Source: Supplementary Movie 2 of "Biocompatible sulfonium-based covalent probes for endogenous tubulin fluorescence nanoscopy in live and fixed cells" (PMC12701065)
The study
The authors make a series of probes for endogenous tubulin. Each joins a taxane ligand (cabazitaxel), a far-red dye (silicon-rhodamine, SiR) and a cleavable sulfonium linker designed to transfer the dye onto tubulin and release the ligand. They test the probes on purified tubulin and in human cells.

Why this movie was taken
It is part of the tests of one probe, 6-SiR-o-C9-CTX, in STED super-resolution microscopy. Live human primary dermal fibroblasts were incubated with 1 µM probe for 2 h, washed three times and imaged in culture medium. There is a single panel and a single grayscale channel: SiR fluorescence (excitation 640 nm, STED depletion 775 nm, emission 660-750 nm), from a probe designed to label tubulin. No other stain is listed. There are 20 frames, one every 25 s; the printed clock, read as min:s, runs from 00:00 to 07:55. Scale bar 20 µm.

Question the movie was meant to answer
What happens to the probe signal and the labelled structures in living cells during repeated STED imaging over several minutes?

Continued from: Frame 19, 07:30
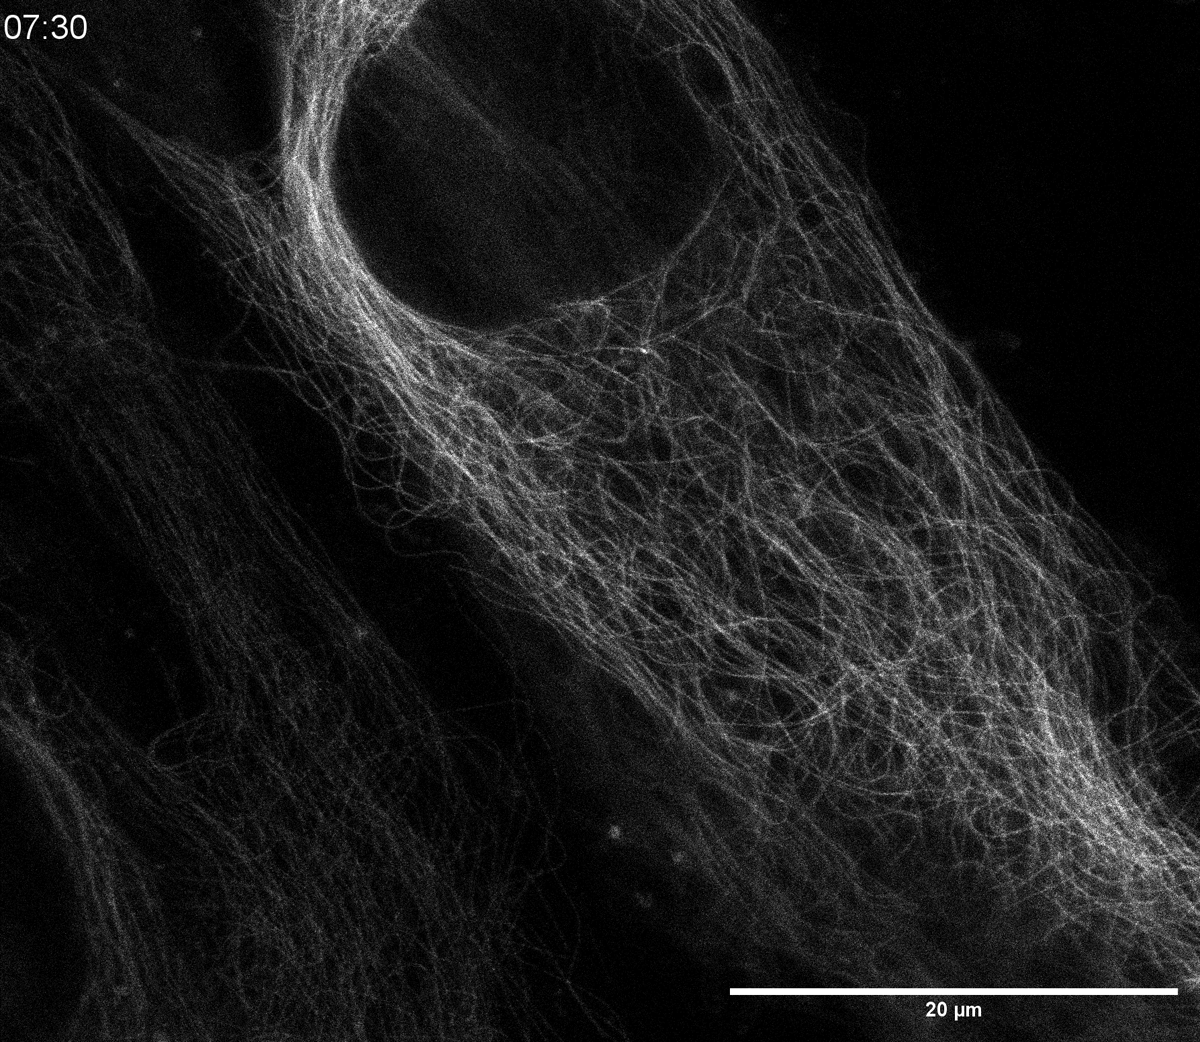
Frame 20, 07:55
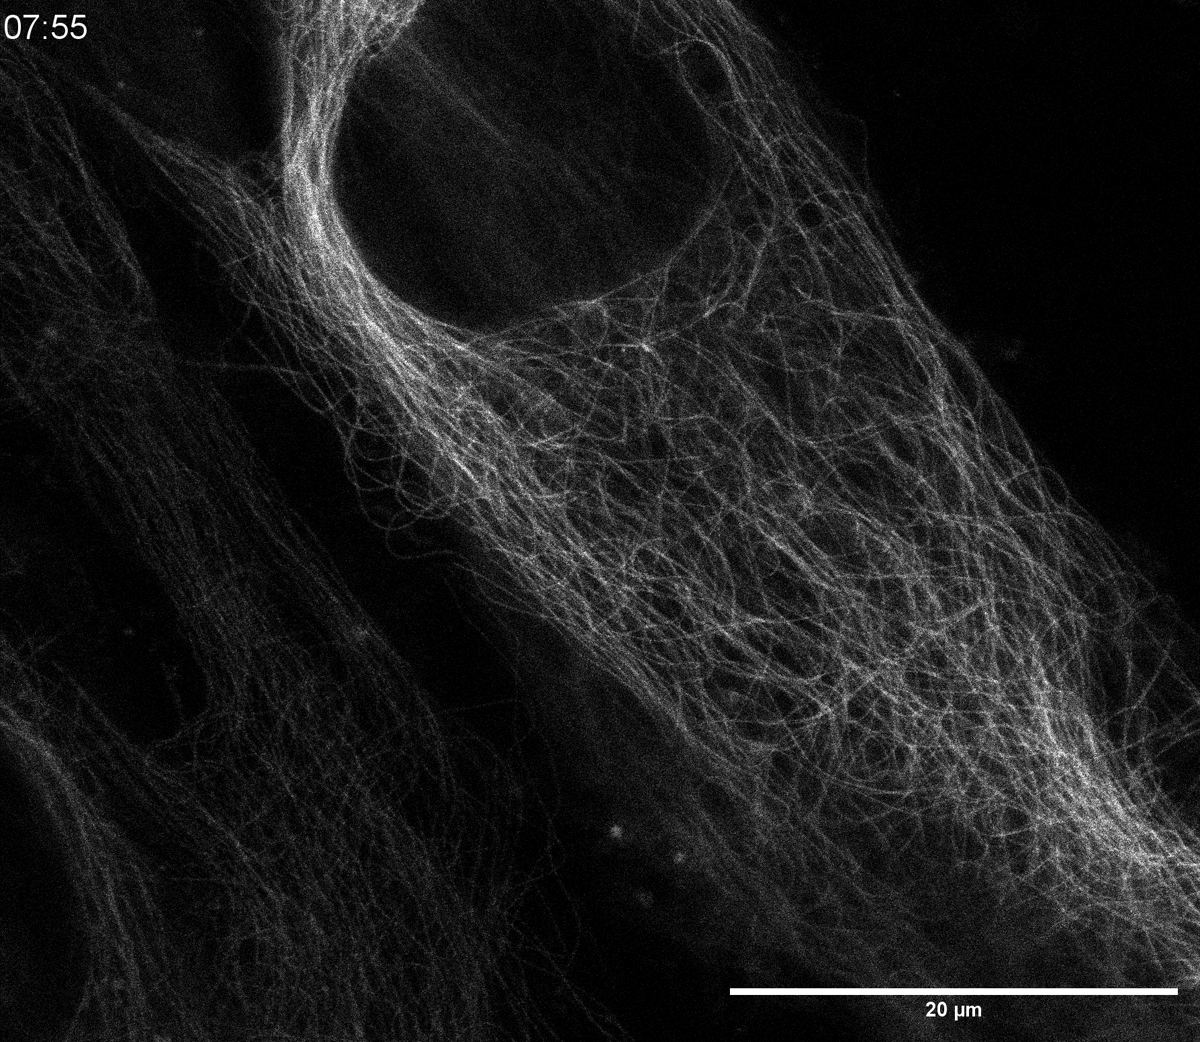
Microtubules keep changing curvature to the last scan, within an architecture that persists. Near the lower edge of the mesh, beside the distal bundle, the oval coil loses part of its upper outline between 07:30 and 07:55, while its lower side remains; one scan cannot tell slipping crosslinks from a filament leaving focus. The neighbouring cell's lobe is still present, but thinner, and its margin has now retreated about 2.2 µm since 05:00. The oval gap beside the nucleus persists.

Over the whole recording, the distal part of the bright cell's array has also crept about 0.8 µm toward the nucleus, whereas the perinuclear bundle has moved less than 0.2 µm. Slow contraction or retrograde flow could carry the network this way, although a slight tilt or shift of the sample is not excluded.

After 20 scans in nearly 8 min, the signal has fallen by 26-28% in this cell, more slowly toward the end, yet single microtubules are as resolvable as at the start, with no widespread breakage. The labelled lattice has thus kept enough dye to report continuous, probably motor-driven bending. That supports stable labelling, but the neighbour's retreat means photodamage is not excluded, and covalent transfer, ligand release and normal end dynamics need separate tests.

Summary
Motors, anchors and crowding probably set the shape of the fibroblast's microtubule network, with slack buckling where neighbours brace it poorly. At 00:00, labelled microtubules form a thick bundle squeezed beside the nucleus and a curly mesh beyond it, and an oval gap framed by filaments flanks the nucleus throughout. By 01:15, mesh filaments have shifted their curves and crossings while the bundle stays put. A hairpin at the outer margin rounds into a ring 1.5-2 µm across by 02:30 and remains recognisable until about 05:50. Another ring appears beside the distal bundle between 05:50 and 06:15, and by 07:05 an angled filament lies in its place. In the lower mesh, a 1 µm ring and a coil last for minutes, then read as one oval by 06:40. From about 05:00 a neighbouring cell's microtubule margin retreats, by about 2.2 µm at 07:55. The distal array of the bright cell creeps about 0.8 µm toward the nucleus over the movie, while the perinuclear bundle moves less than 0.2 µm. Growth and shrinkage at microtubule ends cannot be followed.

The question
The probe signal falls gradually but stays on a continuous, moving network through 20 STED scans. Displayed intensity above background drops by about 6-7% at 01:15, 16% at 03:45, 22-25% at 06:15 and 26-28% at 07:55, so roughly three quarters remains. Loss slows from nearly 5% to about 3% per minute. Filament contrast relative to the mean does not worsen, single filaments stay resolvable and there is no widespread breakage. Bleaching is the simplest explanation, but two neighbouring regions lost only about 15%, so focus, movement or exchange of unbleached dye may also affect the values, which depend on linear display scaling. Without an unscanned or conventional-probe control, the movie cannot show better photostability, covalent dye transfer, ligand release or normal microtubule dynamics. The neighbour's late retreat may be ordinary motility or light stress.

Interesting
1. Rings differ in lifetime: the distal ring is clear for less than a minute, but the outer ring lasts over three minutes despite sparse surroundings, much like the curves in the dense mesh. Crowding alone therefore does not explain persistence; sustained motor force, attachments or taxane-altered stiffness may. Fairly sure of the lifetimes, unsure of the cause. Volumetric imaging, motor inhibition and a taxane-free tubulin label would help.

2. The neighbour's margin retreats at about 0.8 µm/min after five stable minutes, while a labelled strand outside it stays put. Confident of the movement, unsure whether the cell edge moves or light stress triggers it. A membrane marker and an unscanned field would test this.

3. Faint, relatively straight filaments cross the nuclear region throughout, unlike the curly mesh. They are probably microtubules above or below the nucleus, or in a nuclear groove; confidence in position is low. Three-dimensional STED with a nuclear-envelope marker would locate them.

4. Several filaments meet at a lasting bright junction below the nucleus, which shifts by less than 0.5 µm, although most of the mesh does not radiate from it. It may be a centrosome alongside many non-centrosomal microtubules, or merely a crossing. Confidence is low to moderate. Pericentrin or centrin labelling would test this.

